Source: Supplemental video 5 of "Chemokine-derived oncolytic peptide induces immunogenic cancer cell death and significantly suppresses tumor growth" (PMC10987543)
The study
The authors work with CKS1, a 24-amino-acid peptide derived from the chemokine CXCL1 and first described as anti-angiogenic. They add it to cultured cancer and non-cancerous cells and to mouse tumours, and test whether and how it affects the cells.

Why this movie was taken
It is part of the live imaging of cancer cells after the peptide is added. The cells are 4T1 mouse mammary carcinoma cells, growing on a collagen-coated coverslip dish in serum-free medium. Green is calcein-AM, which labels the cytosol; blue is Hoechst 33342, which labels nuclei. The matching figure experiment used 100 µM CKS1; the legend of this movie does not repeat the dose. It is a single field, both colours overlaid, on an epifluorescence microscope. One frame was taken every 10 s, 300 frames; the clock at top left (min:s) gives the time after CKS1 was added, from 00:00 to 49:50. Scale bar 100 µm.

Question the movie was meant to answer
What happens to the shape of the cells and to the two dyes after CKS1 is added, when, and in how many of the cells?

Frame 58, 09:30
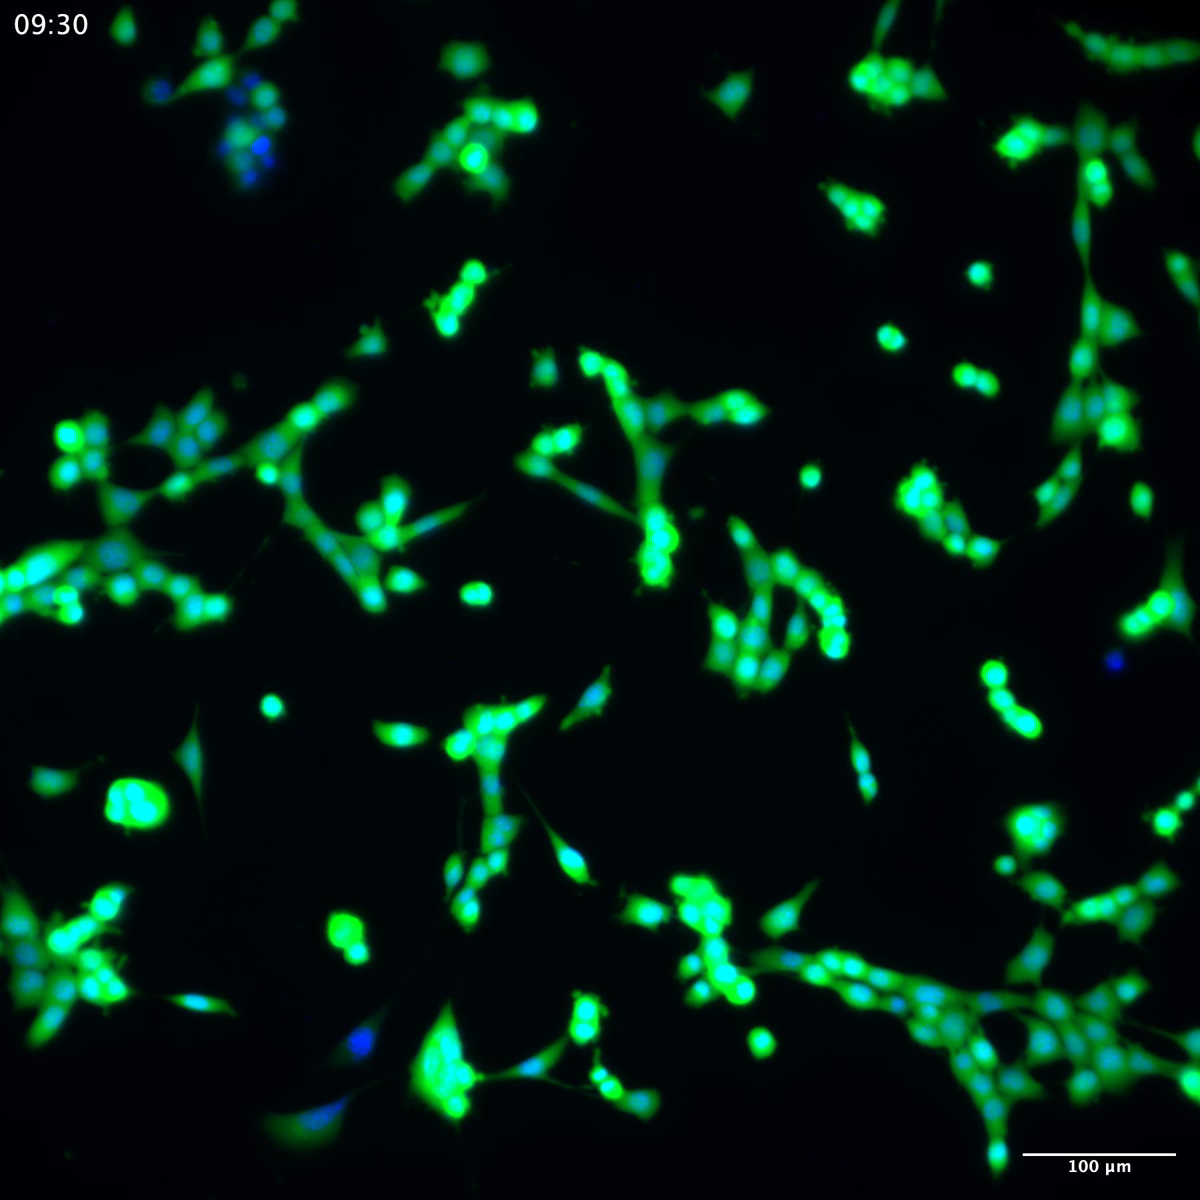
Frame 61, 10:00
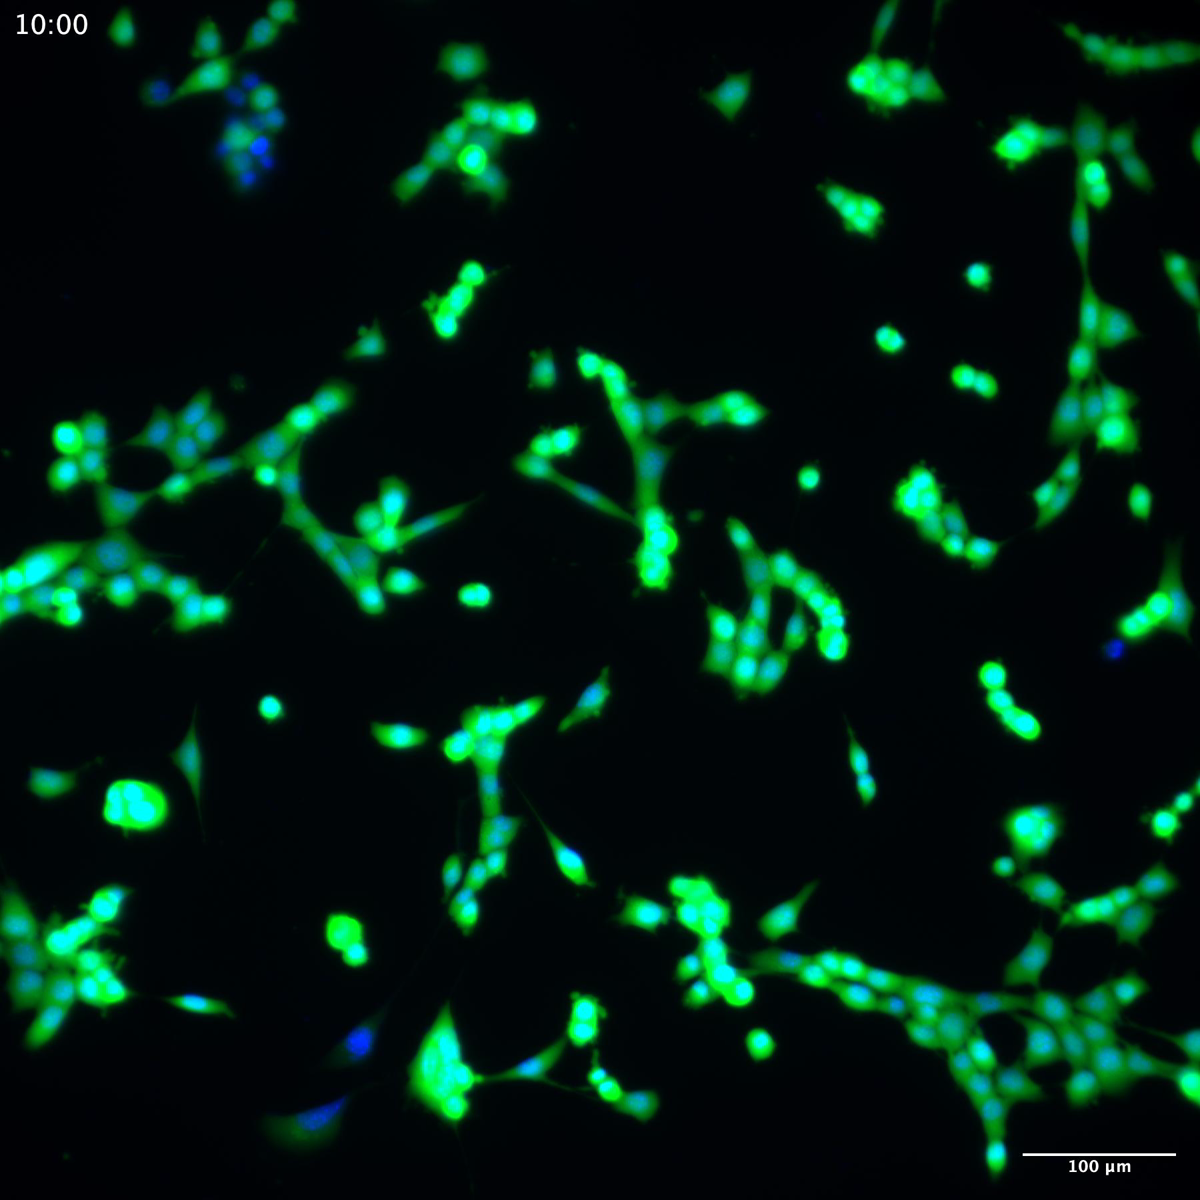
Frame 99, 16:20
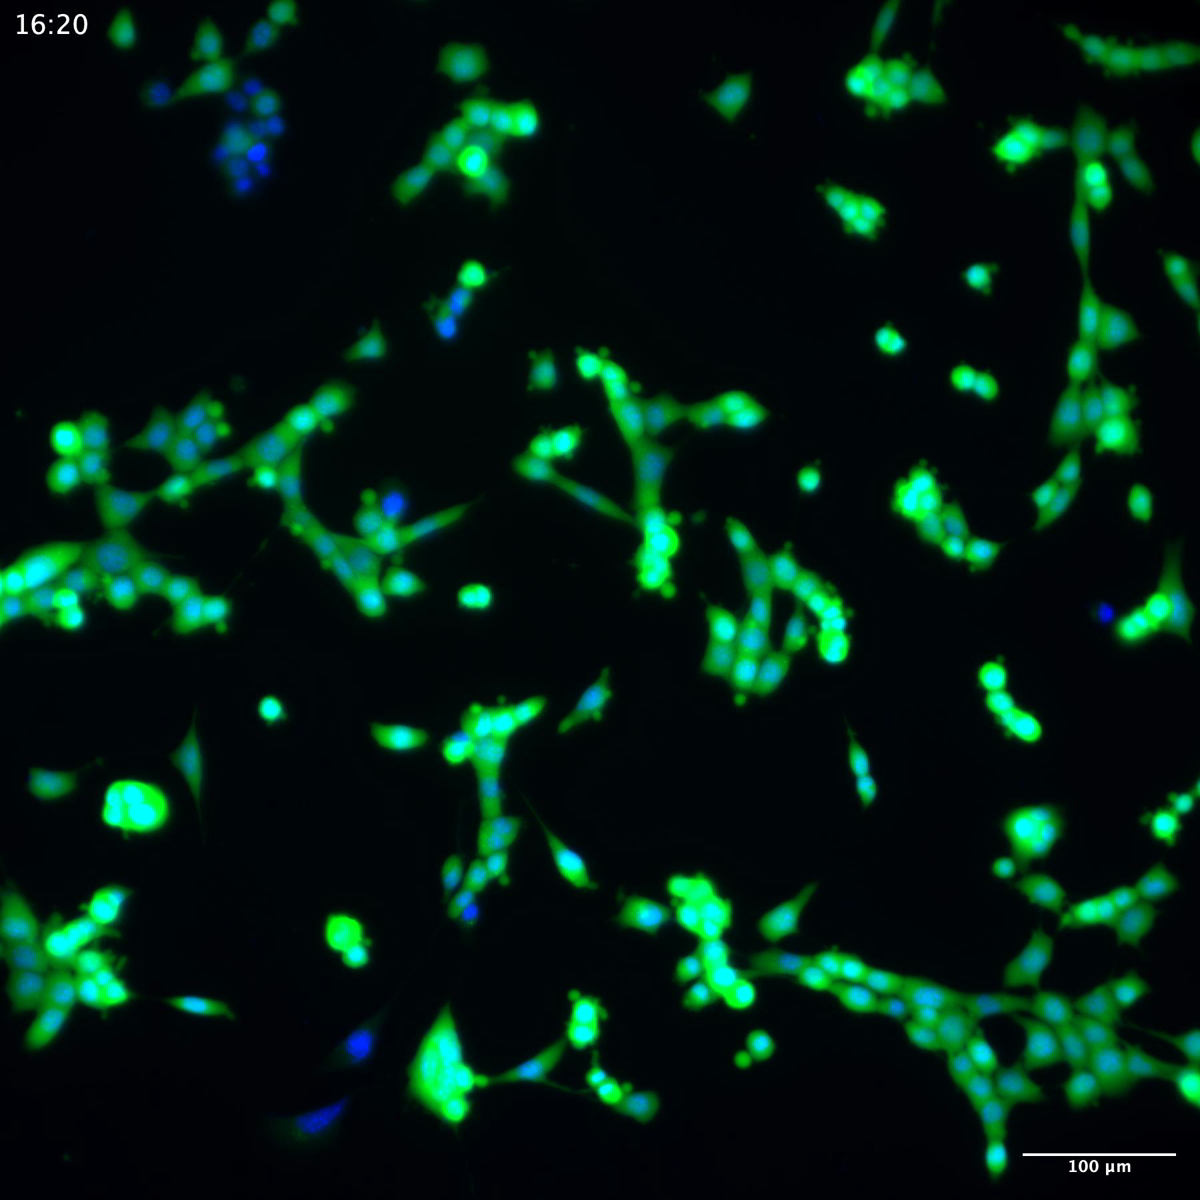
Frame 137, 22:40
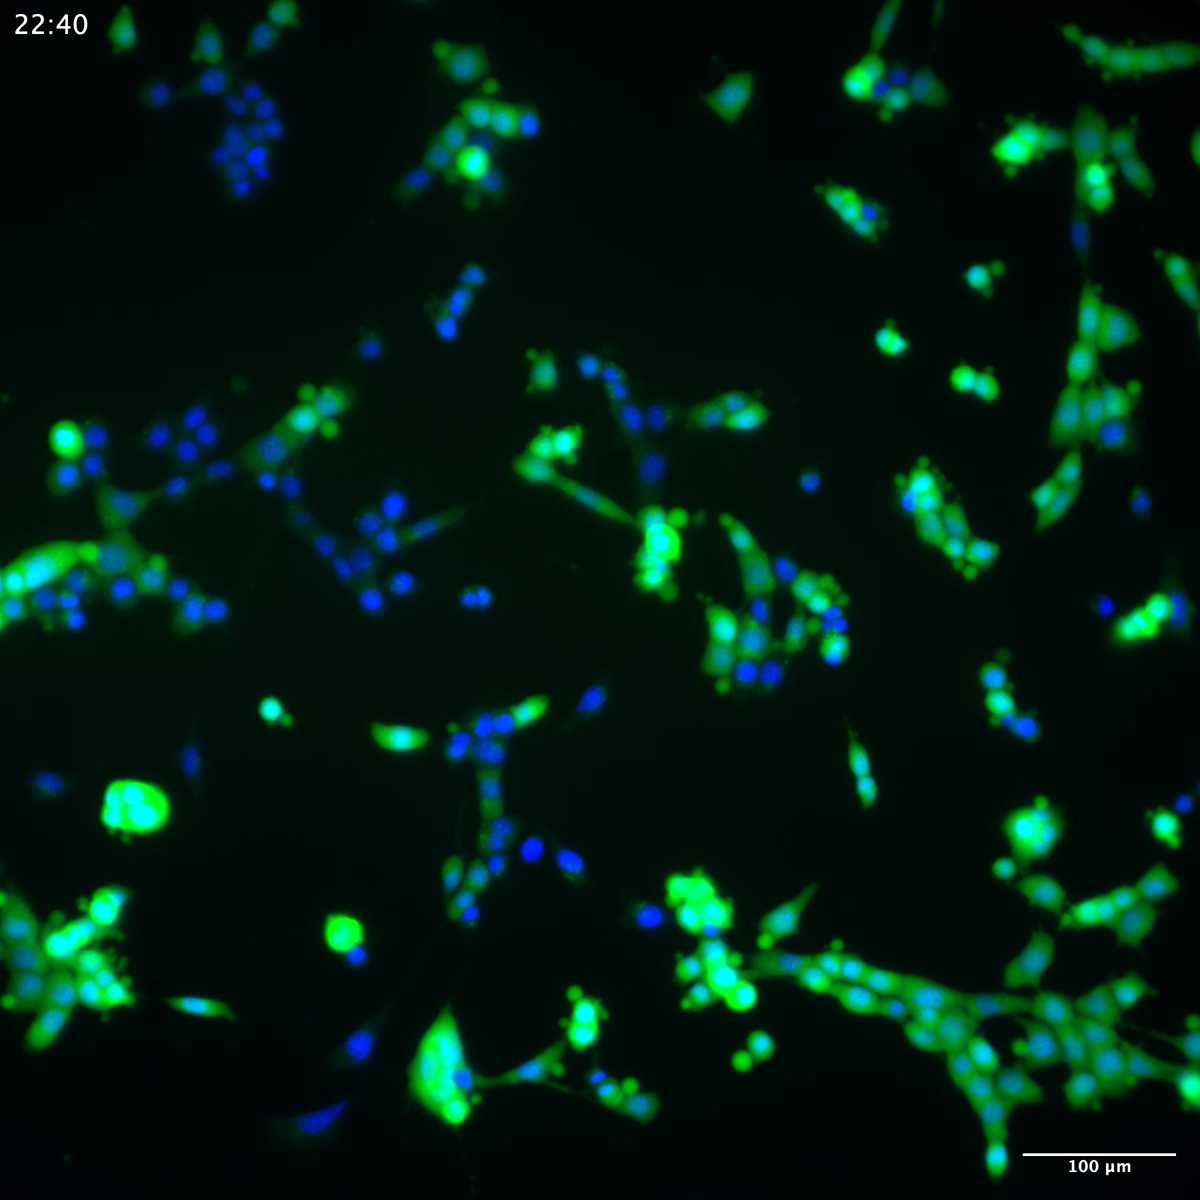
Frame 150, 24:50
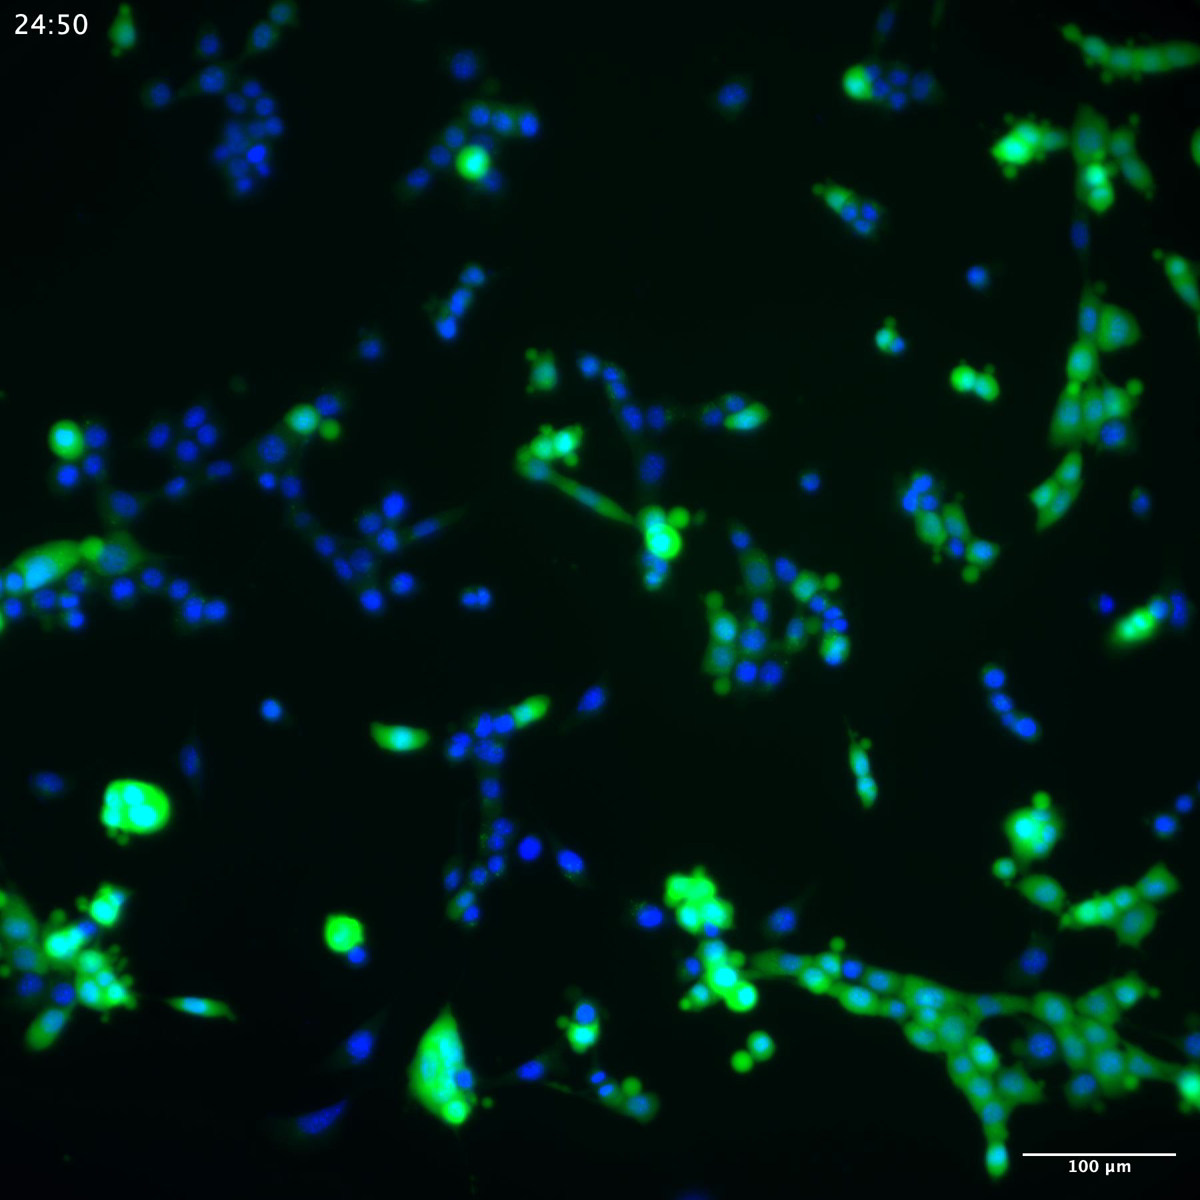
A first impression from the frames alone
Virtually every attached cell loses cytosolic calcein, while its nucleus stays whole and in place. Seen: cells that held calcein for at least the first six minutes empty one by one, about half by 24:50, 90% by 29:50 and the last bright attached cell by 43:10. Nuclei do not visibly shrink or fragment by 49:50, no cell refills, and faint processes can remain after the dye has gone. Known: calcein escapes when the plasma membrane is breached, whereas late apoptosis usually brings nuclear condensation first. Inference: CKS1, described as anti-angiogenic, may act here as a directly or indirectly membrane-lytic peptide. The movie has no untreated control and does not test any death pathway.

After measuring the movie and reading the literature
Peptide makes cancer cells leak, sparing nuclei
After the peptide is added, all 263 tracked attached cancer cells lost their cytosolic dye, half of them by about 24 minutes on the movie clock, while their nuclei stayed in place and almost none shrank; the paper itself reports and plots the dye loss.

What is untested comes first: the movie has no vehicle field, no impermeant DNA dye and no test of how the membrane fails. It is one field.

Within that field the observation is right. All 263 tracked attached cells lost calcein, with half-loss at a median of 24:10 on the movie clock and the last at 42:30. Starting instead from nuclei picked before any loss gave 256 of 256. None of 263 refilled by more than 10%. Nuclei stayed: 256 of 256 kept Hoechst in place, and only 1 of the 152 that could be sized lost more than 10% of its area, with a measure that recovers an imposed 10% shrinkage. The other 111 were not sized. A floating cell that drifts in late stays green to the end, so the claim covers attached cells only.

Bleb-like bodies increase while cells empty and then vanish, but I found one near a cell beforehand in only 124 of 263. Blebs before loss are therefore common, not shown to be universal. Background green rises as cells empty, as expected for dye entering the medium.

The reading, direct or indirect membrane lysis, is supported mainly by the paper: a broken plasma membrane with an intact nuclear membrane at 30 min, LDH release, no block by caspase, RIPK1 or ferroptosis inhibitors, and inactive mutant peptides. Against complete bursting, LDH release was only about 20-30% at 6 h though all tracked cells lost the much smaller calcein. Direct action and host-driven rupture remain unseparated.

The source paper states the sequence and plots the fraction of calcein-positive cells in Fig. 3D; it reports apoptosis only later (Fig. 4). LTX-315 gave a similar lytic death in melanoma cells, without chromatin condensation. Only the live nuclear count is added here.

Two timing cautions remain. Debris is swept off and background drops at 05:20-05:50, as if liquid were added then; a clock started there brings half and 90% loss close to Fig. 3D, though not the earliest losses. And 34 of 263 half-losses fall on frames just after 5-min boundaries. The result is real, correctly read and already published, so interest is low.

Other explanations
1. Bleaching, focus or display scaling (2%). Against: cells empty one at a time beside bright neighbours; Hoechst and sharpness stay stable after 06:00.
2. Calcein export without membrane damage (2%). Against: rapid single-cell drops, peptide entry, LDH and TEM.
3. Apoptosis first, then leakage (3%). Against: 1 of 152 nuclei shrank by more than 10%; caspase-3 not activated at 30 min, Z-VAD does not slow loss. For a later role: caspase-positive cells about 23% at 2 h, 43% at 6 h (Fig. 4D).
4. Peptide opens small pores and a host factor such as NINJ1 or a gasdermin makes the tear (12-15%). For: the swelling/bleb stage and the small LDH fraction. Against: untested.
5. Light or fluid disturbance alone (3%). For: no vehicle field; 34 of 263 losses on boundary frames. Against: the other 229 are not; LDH results without imaging depend on peptide sequence.

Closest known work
Nearest: PMC10987543, the source (opened): same cells, peptide, dye and population curve. PMC10602061, its preprint (opened): same description; no population curve in the passages read. PMC4741498, LTX-315 on A375 (opened): extrusion of cytoplasm in most cells within 15-60 min, PI entry, no chromatin condensation; other peptide and cells, no calcein curve in the passages read. Not opened, abstract only: PMC4589244 (HPRP-A2), PMC9754625 (NINJ1). Left as new: only the live nuclear size count (1 of 152 shrank by more than 10%), a small addition to the paper's TEM, and the caution about the clock.

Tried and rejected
Bleaching and defocus. Refilling (0 of 263). Survivor selection (frame-45 set gave 256 of 256). Nuclear shrinkage (1 of 152, with a working positive control). Blebs before loss in every cell: not shown (124 of 263), so I dropped my first wording. Purely synchronous loss at acquisition steps: 34 of 263, a minority, but a short gap or fluid disturbance at 25:00 is not excluded. Neighbours do empty closer in time than chance (median difference 11 against 25.6 frames shuffled) and right-hand cells later (rho 0.41); I did not take this as signalling, since peptide mixing could give it, and this is untested.

